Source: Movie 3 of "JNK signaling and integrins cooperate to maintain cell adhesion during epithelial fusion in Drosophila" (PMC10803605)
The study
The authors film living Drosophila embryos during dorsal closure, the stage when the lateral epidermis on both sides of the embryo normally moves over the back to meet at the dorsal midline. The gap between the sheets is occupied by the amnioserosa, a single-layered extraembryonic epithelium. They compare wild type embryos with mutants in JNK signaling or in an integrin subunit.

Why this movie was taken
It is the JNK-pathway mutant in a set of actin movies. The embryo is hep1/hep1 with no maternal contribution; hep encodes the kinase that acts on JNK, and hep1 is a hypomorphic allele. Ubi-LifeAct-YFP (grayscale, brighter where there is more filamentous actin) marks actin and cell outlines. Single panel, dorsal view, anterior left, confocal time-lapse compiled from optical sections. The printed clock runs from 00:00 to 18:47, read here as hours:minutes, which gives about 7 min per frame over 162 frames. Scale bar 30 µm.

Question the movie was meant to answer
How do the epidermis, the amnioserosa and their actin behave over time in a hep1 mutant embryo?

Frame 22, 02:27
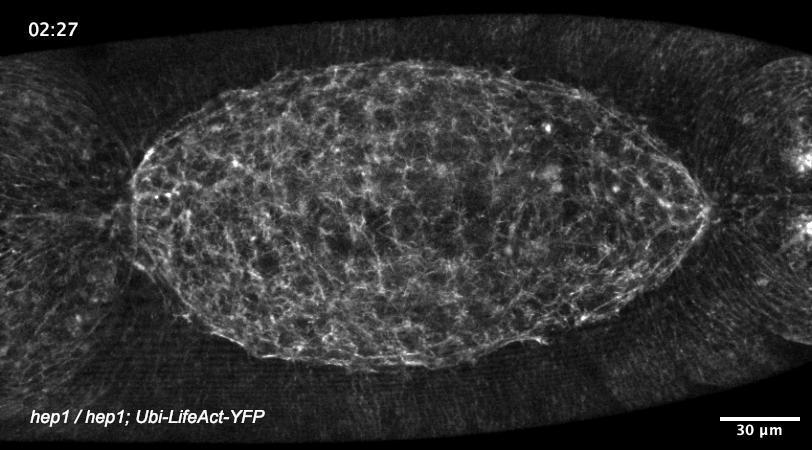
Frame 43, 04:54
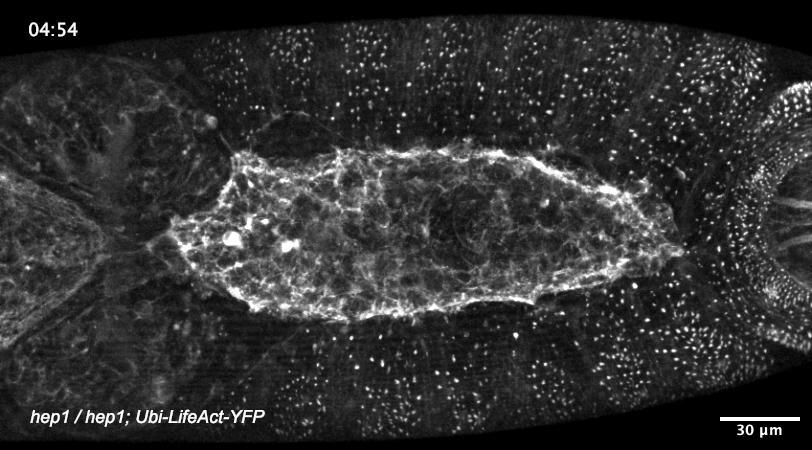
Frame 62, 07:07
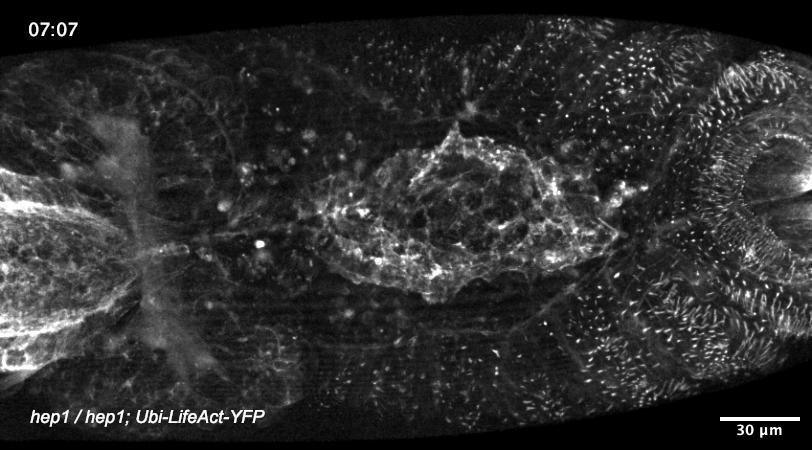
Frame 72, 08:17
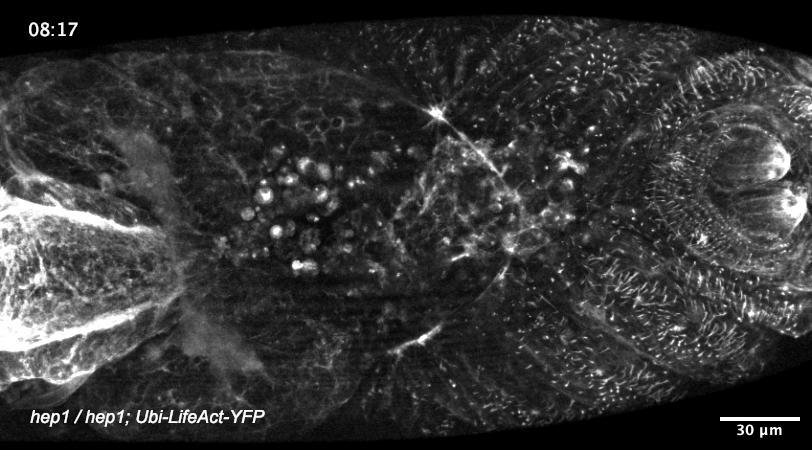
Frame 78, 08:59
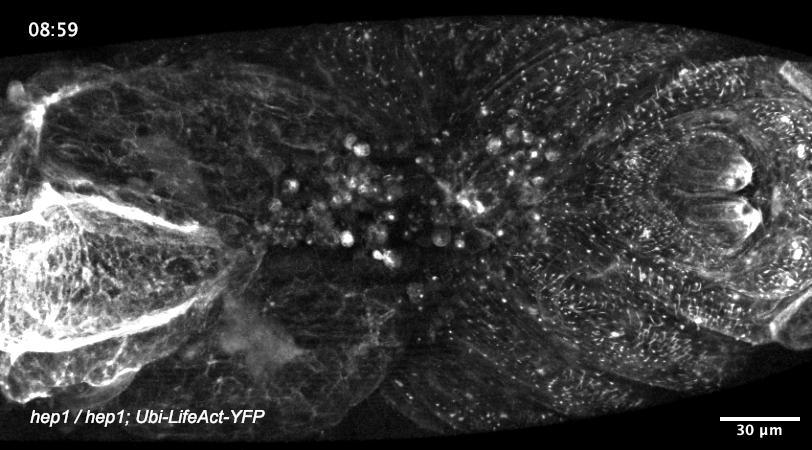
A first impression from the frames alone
The bright border actin leaves with the amnioserosa, and the epidermis later makes a second, separate actin edge. Seen: between 03:09 and 04:54 a thick, ragged actin border develops around the opening. When the tissues separate, the bright border stays on the amnioserosa (05:50-07:07), while the adjacent epidermis is left with little actin. Strong epidermal edge actin appears only later, from about 07:28-08:03. Established: the wild-type cable belongs to epidermal leading-edge cells. Inference: much of what looks like a leading-edge cable in this mutant before separation may be in peripheral amnioserosa cells, or in leading-edge cells torn away with them. This matters because scoring cable presence from LifeAct alone could then assign it to the wrong tissue, and the tear could lie within the epidermis.

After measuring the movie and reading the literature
Mutant's bright actin rim stays with amnioserosa
In one fly embryo with weak JNK signalling, the bright actin rim around the dorsal opening stays on the shrinking amnioserosa when the tissues separate, and the skin edge, dim at first, later becomes bright in spots and short bundles.

The test that would settle this, labelling each tissue, cannot be run: LifeAct is everywhere. What follows comes from one hep1 embryo, the only one filmed through separation.

During dorsal closure the epidermal edge normally carries an actin cable facing the amnioserosa. JNK mutants are said to lack much of it, yet this embryo shows a thick bright rim around the opening. Along the lower border its peak rises from 123 at frame 22 to 210-245 at frames 40-46. When the tissues part, the rim travels with the amnioserosa, above and below. The epidermal margin left opposite is faint, about 53 against 40-44 in neighbouring epidermis, and 0.27-0.30 of the rim.

The rim stays at 216-219 through frames 49-55. That argues against much of it having stayed with the epidermis, but the values are near saturation and noisy; a loss of 10-15% would be missed, and a second detector shows an earlier decline.

The integrin mutant mys1 is a useful contrast. Its freed epidermal margin is bright from the first gap, 193 and 170 in the two earliest frames measured; the second mys1 movie agrees by eye. So this marker can show a cable that remains with the epidermis. But mys1 also has a bright amnioserosa margin, and one later frame was not above its null. The difference between genotypes is therefore mainly the weak hep1 epidermal edge, not a rim unique to hep1.

Were leading-edge cells torn away? The distance from edge to nearest hair is 4.9-6.4 µm before and 5.3-6.9 µm after, which does not suggest a lost row. Hairs were still emerging, so this is moderate evidence. Rapid cable loss between frames also remains possible.

Later the epidermal edge brightens. An upper focus is within background until frame 60, then rises from 125 at frame 62 to 241 at frame 72, despite isolated background hits up to 169. The lower edge brightens from frames 64-67. Hairs converge on the foci, so bunching and new assembly are not separated. The other hep1 movie starts after separation: dim margin, no clear late edge.

The paper states reduced edge actin in hep1 and a kept cable in mys1; its Fig. 1D pictures both the dim and the late bright edge. What is left as new is the side assignment and the timing, a modest clarification.

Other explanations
1. Leading-edge cells torn off with the amnioserosa. For: smooth bright rim and tethers. Against: nearest hair to edge is 4.9-6.4 µm before (frames 38-44) and 5.3-6.9 µm after, and no hair-bearing strip is seen on the amnioserosa. Weaknesses: frame 36 gave 8.2 µm, and hairs were still emerging, which shortens the distance and could hide or mimic a change; a hairless row is not excluded. About 0.15.

2. The epidermal cable is disassembled at separation while the amnioserosa rim brightens independently (the first reader's refuting case; the paper says the cable disassembles). For: possible epidermal outer line, a possible small step loss, 7-min sampling. Against: dim margin in the first resolvable frames. About 0.2.

3. Focus, depth or display effect on the freed margin. Against: adjacent hairs stay sharp and mys1 margins are bright with the same marker. No z-stack was available, so not fully tested. About 0.05.

4. Late edge only: bunching of existing actin as the margin folds, or a purse string. Hairs converge on the foci. Undecided.

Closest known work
Nearest is the source paper PMC10803605 (opened, first part of text and Figs 1-3, S1): same embryo; it states reduced leading-edge actin in hep1 and a kept cable in mys1, and pictures both stages. Left as new: assigning the pre-separation rim mostly to the amnioserosa side, its measured build-up, and the delayed brightening of the epidermal edge.
PMC9553006 (passages opened): septate-junction mutants; passages returned do not describe a rim handed to the amnioserosa.
PMC5495517 (passages opened): JNK/Egfr; passages returned show bsk cuticle holes only.
PMC4718732 (title and opening only): Crumbs mutants with overactive actomyosin in the amnioserosa; different gene.
Young 1993, Jacinto 2000 and Gorfinkiel 2009 are known only through the source paper's citations. Six searches gave no title or opening with this sequence.

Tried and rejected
Brightness jumps or spliced frames: not found. Torn leading-edge row: hair spacing does not support it, with the weaknesses given. Lower ridge at frame 72: negative (38 against 36-43), line probably misplaced, so the lower late rise rests on frames 64-67 only. The border detector is less reliable after frame 61. mys1 frame 20 margin: not above its near null. Puc movie: no actin marker. Tissue ownership of the rim: cannot be tested with these movies.

